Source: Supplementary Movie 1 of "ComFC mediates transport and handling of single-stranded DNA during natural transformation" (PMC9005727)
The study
The authors ask what the protein ComFC does when H. pylori takes up DNA from its surroundings. They use genetics, microscopy, biochemistry and a crystal structure, and compare wild-type bacteria with mutants lacking comFC or the membrane channel gene comEC.

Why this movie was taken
It is the wild-type reference for the two mutant movies. Live bacteria express GFP (green, showing the cell bodies). They were incubated for 7 min at 37 °C with a 408 bp double-stranded DNA fragment labelled with ATTO-550 (red), washed to remove unbound DNA, covered with low-melting agarose containing serum, and imaged at 37 °C by confocal microscopy with a 60x objective. The methods say such cells were followed for 3 h; the frame interval and a scale bar are not given for this file. Single panel, green and red merged.

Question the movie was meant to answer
Where is the red DNA signal relative to the green bacteria, and does its position, size or brightness change over time?

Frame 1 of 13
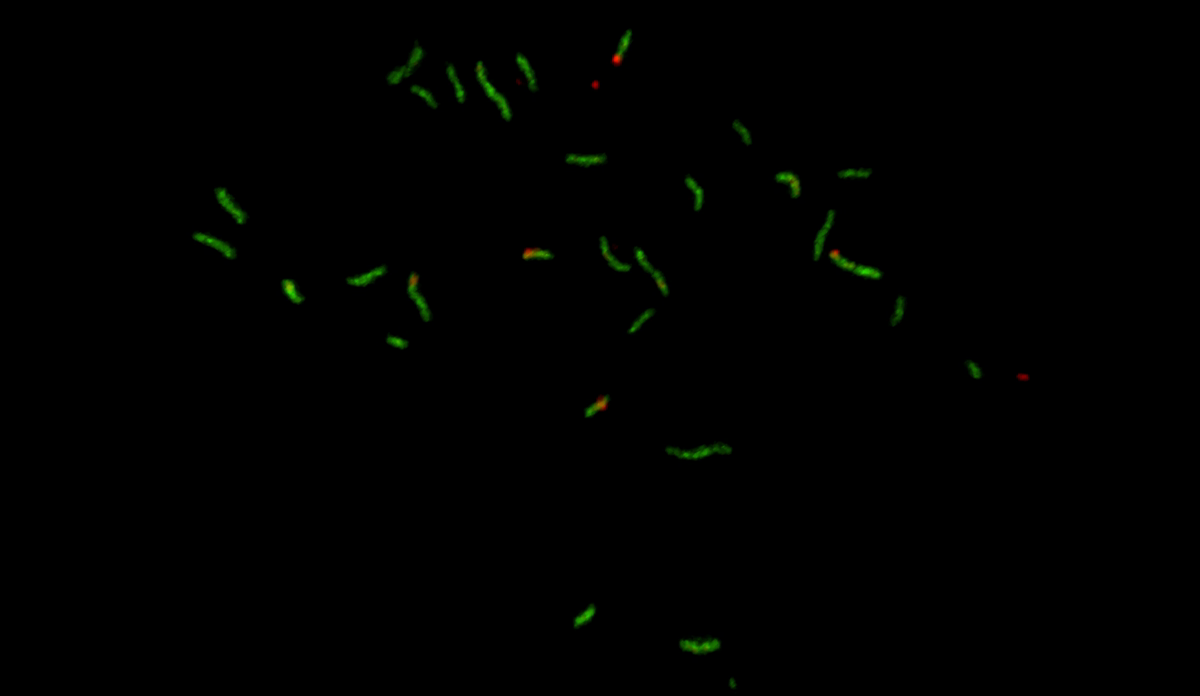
These Helicobacter pylori cells are naturally competent: they can import DNA from outside and recombine it into their chromosome. From other work, the ComB system, related to type IV secretion machines, draws double-stranded DNA across the outer membrane into the periplasm, where ComH binds it (PMC6877725). The ComEC channel then passes a single strand across the inner membrane to the cytoplasm, where proteins such as DprA and RecA handle it. What ComFC adds to this route is the study's question, and these wild-type cells set the reference.

After the 7 min pulse and wash, the bacteria have already captured DNA, but unevenly. Roughly eight or nine of about thirty GFP-filled cells carry ATTO-550 signal, mostly as one compact patch at or near a pole, while the rest show none clearly; about 20% of wild-type cells form foci in earlier work (PMC6877725). A 408 bp fragment is only about 140 nm long, so the brightest patches probably hold many fragments gathered at a local uptake site or periplasmic store. A few foci lie away from any visible cell, perhaps DNA aggregates or DNA on cells lacking detectable GFP.

The periplasm is too thin to resolve here, so overlap with GFP cannot separate surface, periplasmic and cytoplasmic DNA. Lack of overlap says more: the isolated cell's polar store lies about three quarters beyond the GFP outline, so most of it is probably outside the cytoplasm, in the periplasm or on the surface.

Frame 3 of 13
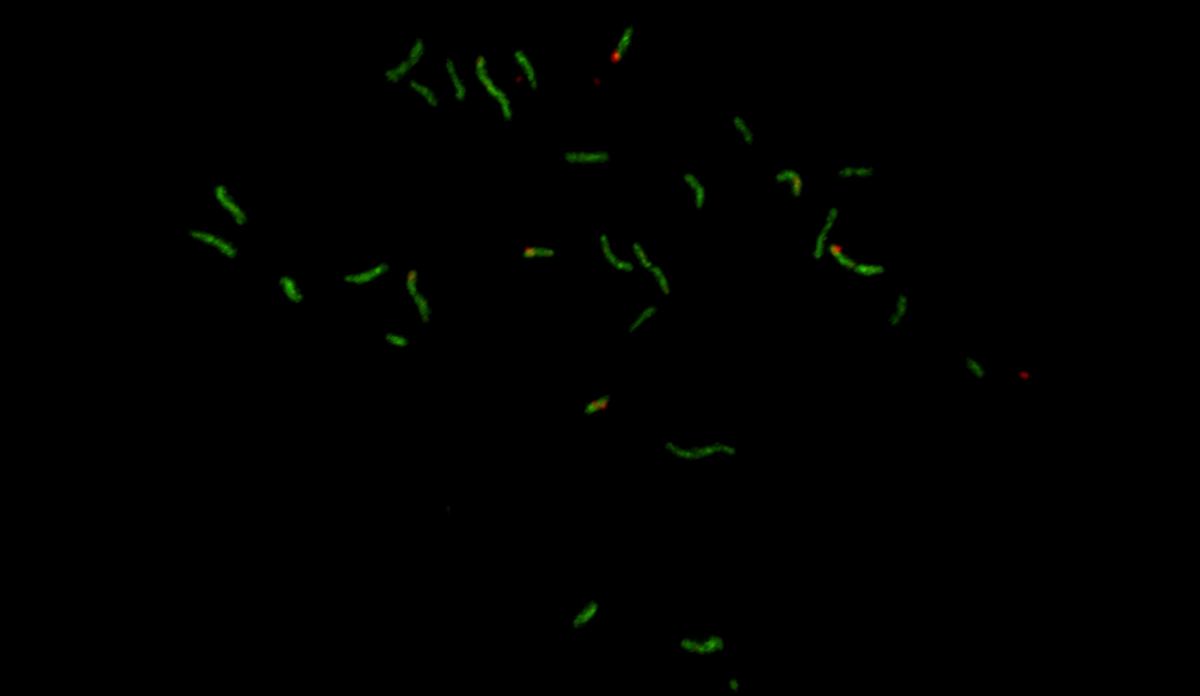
The captured DNA is starting to behave differently from cell to cell. The two strongest polar stores, on the long curved cell and on the isolated cell beside a free focus, stay bright at their poles, so most of this DNA remains locally held. In one short cell the ATTO-550 patch changes from a compact bulge near one end to a longer, lobed streak along the body. This may be DNA spreading within the periplasm, or some of it entering the cytoplasm, but the cell's outline also shortens by about a sixth, so it may be tilting and showing the patch from another angle.

In two other cells the polar patches lose a third to a half of their signal, and a small cell's patch is missing in frames 2 and 3. Import and dilution of the dye could explain this, but so could bleaching or focus: one of the cell-free foci also fades to about a quarter, where no uptake is visible, while another persists. Weak spots in several other cells flicker without a trend. The bacteria hold their positions, with no clear division.

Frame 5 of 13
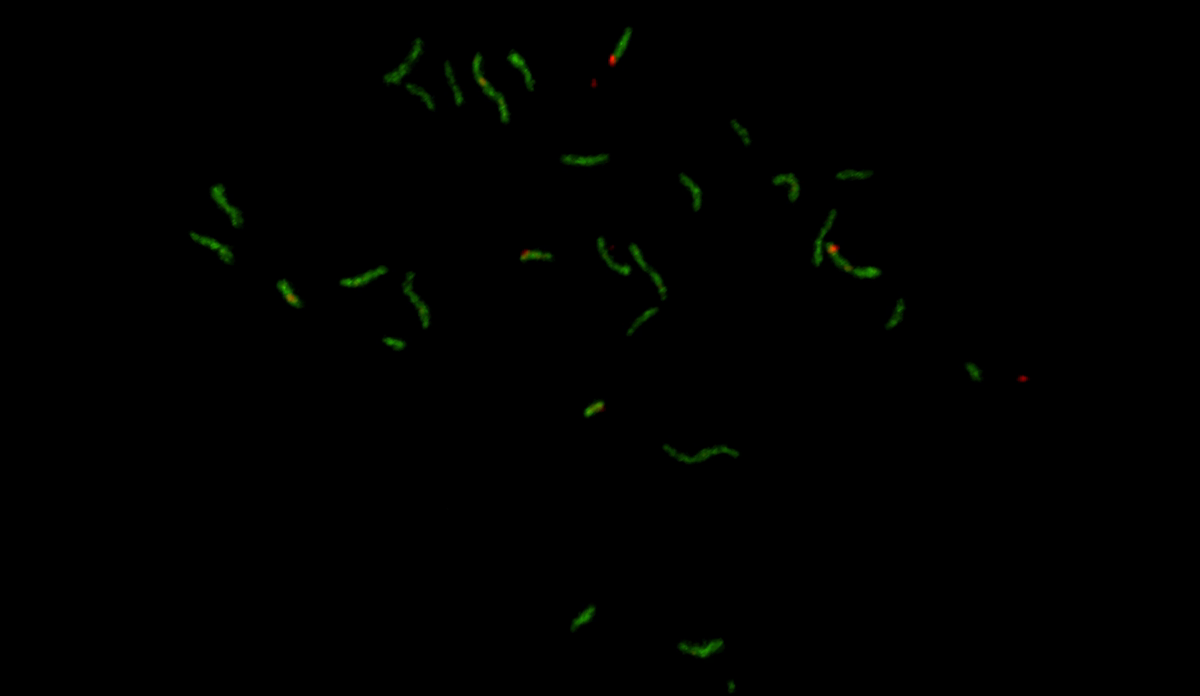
DNA signal is now fading from several of the smaller stores, while the largest hold. The polar patch on the kinked cell beside the small cells is gone by frame 4 and still absent in frame 5, and the hooked cell loses its streak more gradually. The lobed streak in the short cell has dimmed to well under half of its first signal. That cell's outline is now about a third shorter than at the start, so it is probably tilting out of the focal plane, and its streak cannot be read as DNA spreading along the body.

Meanwhile, ATTO-550 builds up over two frames in the small cell whose patch had disappeared after frame 1, but now just past the middle, in the other half from where it began. In the long cell of the upper group, the faint polar signal gives way to a brighter spot about two fifths of the way along. With unbound DNA washed away, these are probably already captured DNA moving or coming back into focus, in the periplasm or after ComEC transport, rather than new uptake. Rolling could mimic the movement, and bleaching could explain losses, though the two brightest polar stores and two cell-free foci persist.

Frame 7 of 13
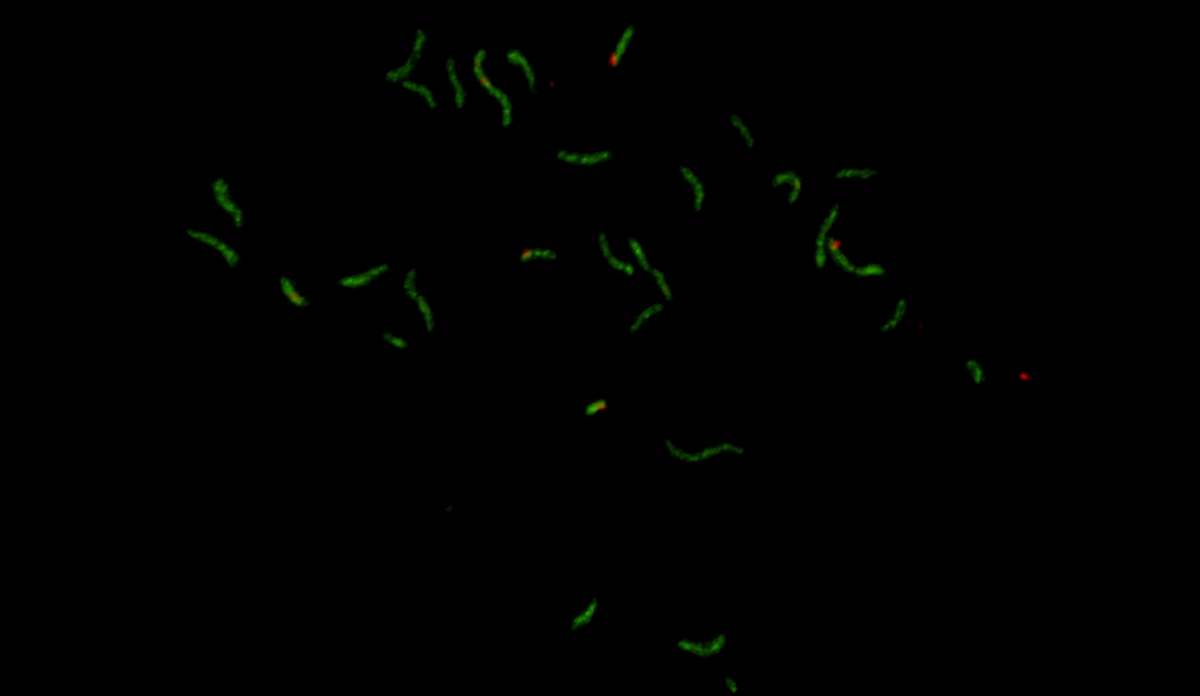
The largest DNA stores keep their places while the bacteria carry on growing. ATTO-550 stays at the same pole of the isolated cell, the long curved cell and two short cells, and the internal focus in the small cell keeps its place, so release from these sites is slow. Their brightness is less steady: the long curved cell's store drops by about two fifths in frame 6 and partly recovers in frame 7. The long cell of the upper group keeps its spot over a third of the way along and shows a weaker signal near its pole. The curved cell loses a faint second spot along its body.

The hooked cell regains weak signal, so its earlier loss was not complete. One cell-free focus halves and recovers, and the one beside the isolated cell disappears while another comes into view nearer the upper group, perhaps the same particle after drifting. Focus and movement alone can therefore produce such swings and losses, with no uptake.

Growth is clear: the long wavy cell is now about 30% longer than at the start. Two long cells show a narrowing or gap in GFP along their length, possibly early division, though tilt could mimic this. The cells therefore remain active, and growth would help dilute any imported dye.

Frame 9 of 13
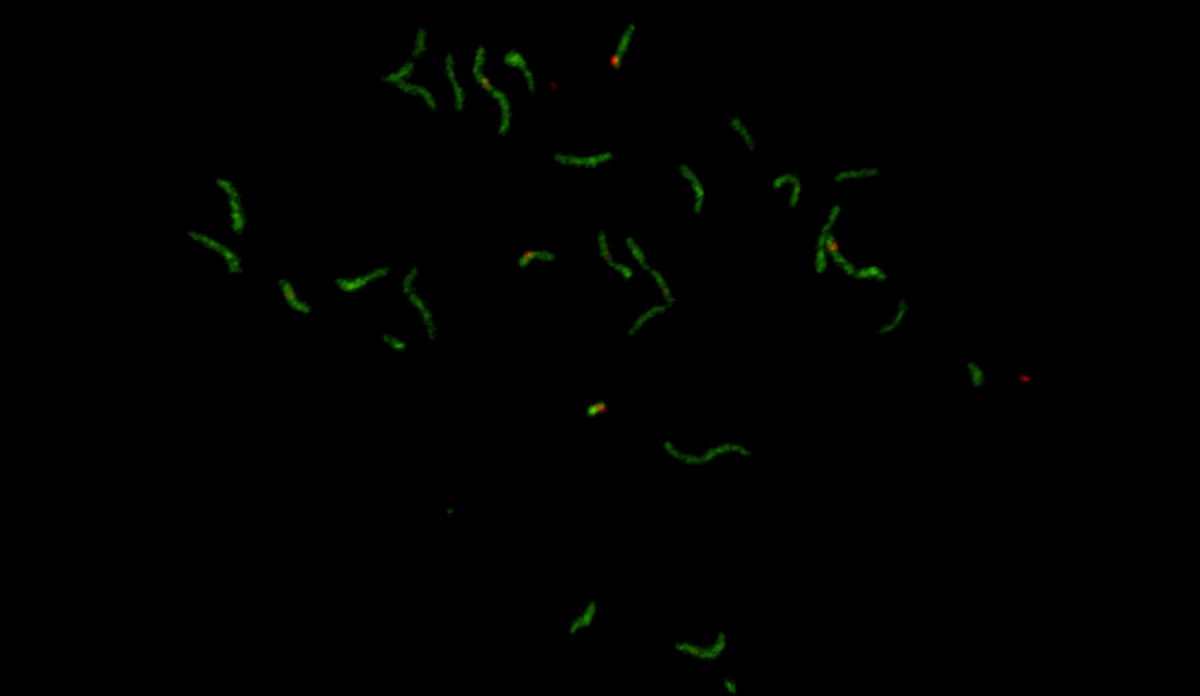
Captured DNA is still held in discrete stores, but several now sit differently relative to their growing cells. In the small cell with an internal focus, the ATTO-550 spot dims and goes from just past the middle to the other half, while the cell lengthens mostly at the opposite end. The DNA may be moving, in the periplasm or the cytoplasm, or growth may have shifted the cell around it. The isolated cell keeps its bright polar store, but GFP now extends alongside and a little past it, so about half of the store overlaps GFP where most had lain outside. In the short cell with a polar patch, GFP likewise extends past the patch. Import would raise the overlap, but growth of the pole beside a fixed patch, bending or rolling could also do this, and a nearby cell visibly reverses its curve.

The compact short cell's patch, which had faded, brightens again to about two thirds of its first level as the cell's outline shortens further, so its swings probably follow tilt rather than DNA loss. The long curved cell's store dips, but no lower than in frame 6. The hooked cell again loses its weak signal.

The long wavy cell is about a tenth longer, and one upper-group cell now shows a clear GFP gap, supporting division there, although part of it leaving focus remains possible.

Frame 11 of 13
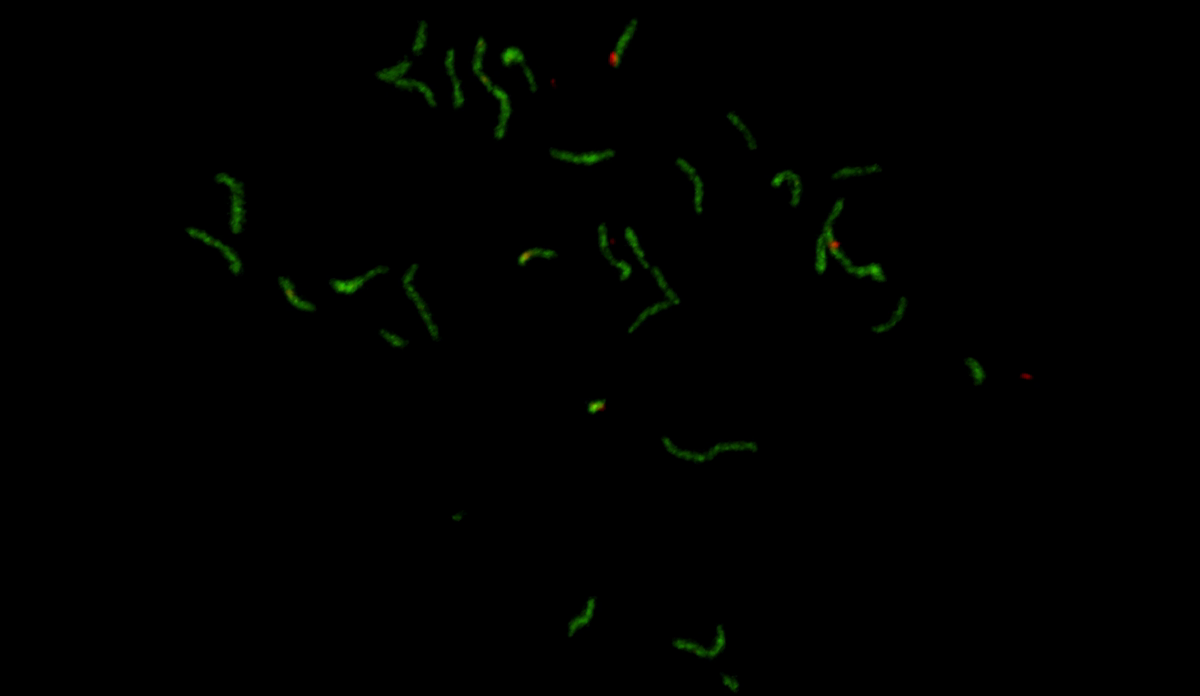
The DNA signal now swings in both directions, with no general emptying of the stores. The long upper-group cell's internal ATTO-550 spot dims stepwise, and a faint spot in a long central cell is lost. The compact short cell's patch brightens in frame 10 almost to its starting level, then drops by more than half in one frame, which is more like a tilting cell than steady import. The long curved cell's store recovers from its dip. In the short cell with the patch beside its pole, the patch dims, then brightens again as it comes to overlap GFP almost completely. That could mean transfer into the cytoplasm, but a slight roll of the cell would look the same. In the isolated cell the store stays bright, but its overlap with GFP falls back to about a third in frame 11, so that overlap also depends on how the cell lies.

Growth continues: the long wavy cell gains nearly another tenth in length. The long central cell's narrowing opens into a gap, with the facing ends now slightly offset, as expected if daughters are separating. In another long cell the earlier gap closes, so that one was probably tilt or focus rather than division.

A flickering faint focus beside a central cell lies outside its GFP, so it is probably surface-bound or free DNA.

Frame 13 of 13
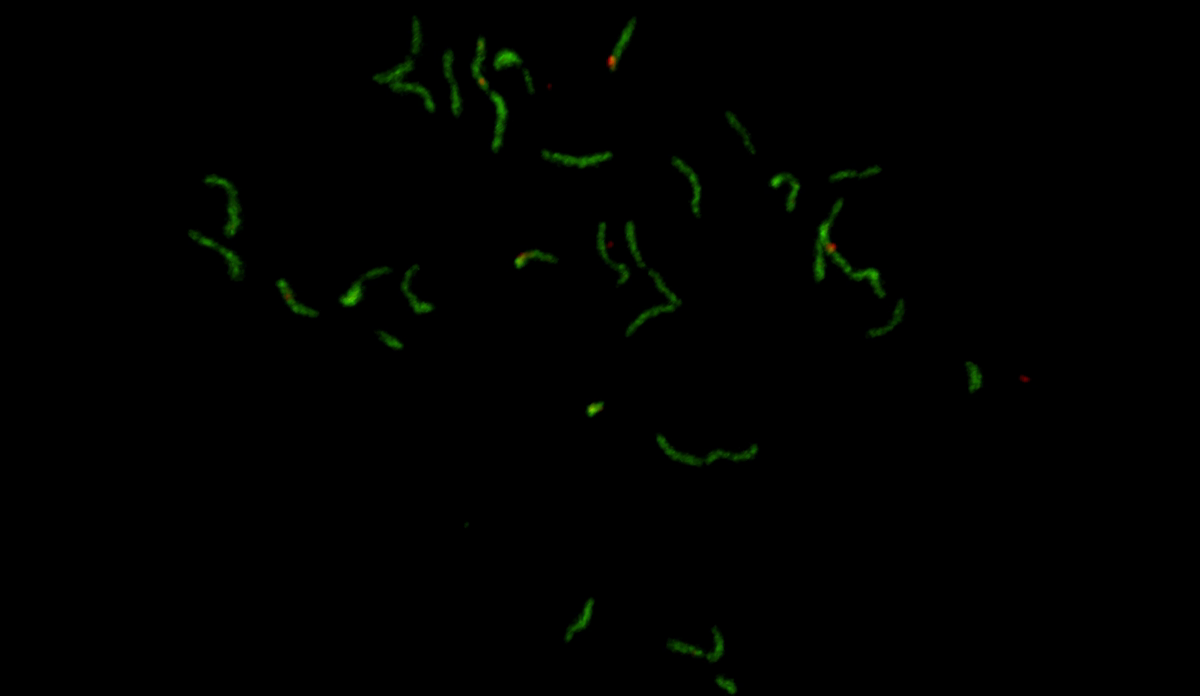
Captured DNA ends the movie still in discrete stores while the bacteria keep growing and dividing. In the long upper-group cell, a GFP gap opens and two separate halves appear, as expected of daughters parting. The ATTO-550 spot brightens again in one half near the new end, so only that daughter seems to inherit this store, and the earlier stepwise dimming was not lasting loss of DNA. The long wavy cell, now about 1.7 times its starting length, develops a narrow gap, and a curved cell also shows one, perhaps their own divisions. The kinked cell suddenly shortens and hooks, more likely by bending or leaving focus.

In the isolated cell the pole now extends well past the store, and about two thirds of the store overlaps GFP, against about a quarter at the start. This is the change expected if DNA enters, but the store stays compact and on one side, so a pole growing past DNA fixed to the envelope, or rolling, fits as well.

In the short curved cell, the patch overlapping GFP returns to the cell's outer edge, which favours rolling over transfer to the cytoplasm. The compact short cell loses its distinct patch only in the last frame, when its outline is about half its original length, so tilt is a likely cause.

Both largest stores persist and no cell fills evenly with dye. Much of the detectable DNA stays localised, plausibly in the periplasm, although dispersed cytoplasmic dye could be hidden under the faint signal that GFP itself gives in the dye channel.

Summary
*H. pylori* imports DNA in two steps. From other work, the ComB system brings double-stranded DNA into the periplasm, then ComEC passes a single strand into the cytoplasm (PMC6877725). Times can be given only as frame numbers, because this file gives no interval; the methods say such cells were followed for 3 h.

In frame 1, roughly eight or nine of about thirty cells carry ATTO-550 DNA, mostly as one compact patch at or near a pole. The dye signal on cells falls by about 45% by frame 6 as several smaller stores weaken or go, then roughly levels off. Meanwhile a spot appears inside the long cell of the upper group, and a small cell's lost patch returns in its other half. The remaining stores fluctuate, some recovering, and the two brightest persist to frame 13. The isolated cell's store keeps about four fifths of its signal while its overlap with GFP rises from about a quarter to two thirds.

Meanwhile the bacteria grow: the GFP-filled area rises about 1.5-fold, the long wavy cell lengthens about 1.7-fold, and gaps in GFP suggest division in an upper-group cell by frame 9, a long central cell by frame 11 and the long upper-group cell by frame 13. The cells therefore stay active while much of the detectable DNA remains concentrated in foci.

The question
The movie answers this partly. The DNA lies in discrete foci at or near poles, at cell edges, or overlapping GFP (frame 1), and no cell fills evenly with dye. The two brightest stores stay near their original poles through frame 13, though the isolated cell's store comes to overlap GFP more, chiefly from frame 8 on. Several smaller stores fade or vanish (frames 2 to 5), some return, and a few appear or shift inside cells (frames 4 to 9).

Overlap with GFP cannot separate periplasm from cytoplasm, so transport through ComEC is not shown. Nor does fading show import: in the comEC mutant movie, two of three cell-associated stores also fade almost completely. Bleaching, focus, tilt and rolling could explain many changes, since a cell-free focus also varies about twofold. In earlier work the volume of internalised DNA grew in wild-type cells and stayed blocked in the periplasm without ComEC (PMC6877725); only the isolated cell's overlap points that way here. The role of ComFC needs many cells of each strain.

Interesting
1. Only about a quarter to a third of the cells hold visible DNA at the start, close to the 20% reported before (PMC6877725). Uptake machinery may be active in only some cells, or faint uptake may go undetected. I am confident of the uneven signal but not its cause. Labelling a ComB protein and ComH while feeding DNA would test this.

2. In the long upper-group cell, the DNA spot ends in one apparent daughter, near the new end (frame 13). A store tethered in one place could be inherited by one daughter only, making sisters unequal in their chance of transformation. I am moderately sure, as this is one cell. Membrane dye and lineage tracking would test it.

3. That spot stays about two fifths of the way along as the cell lengthens on both sides (frames 5 to 13), and in the isolated cell and a short cell GFP comes to extend past a patch that began at the pole, in the isolated cell by most of a cell width. The DNA may be attached to the envelope and carried by its growth, rather than entering the cytoplasm. I am unsure, since rolling or import could mimic this, and the isolated cell's overlap drops briefly in frame 11. Pulse-labelling new cell wall alongside the DNA, in three dimensions, would help.

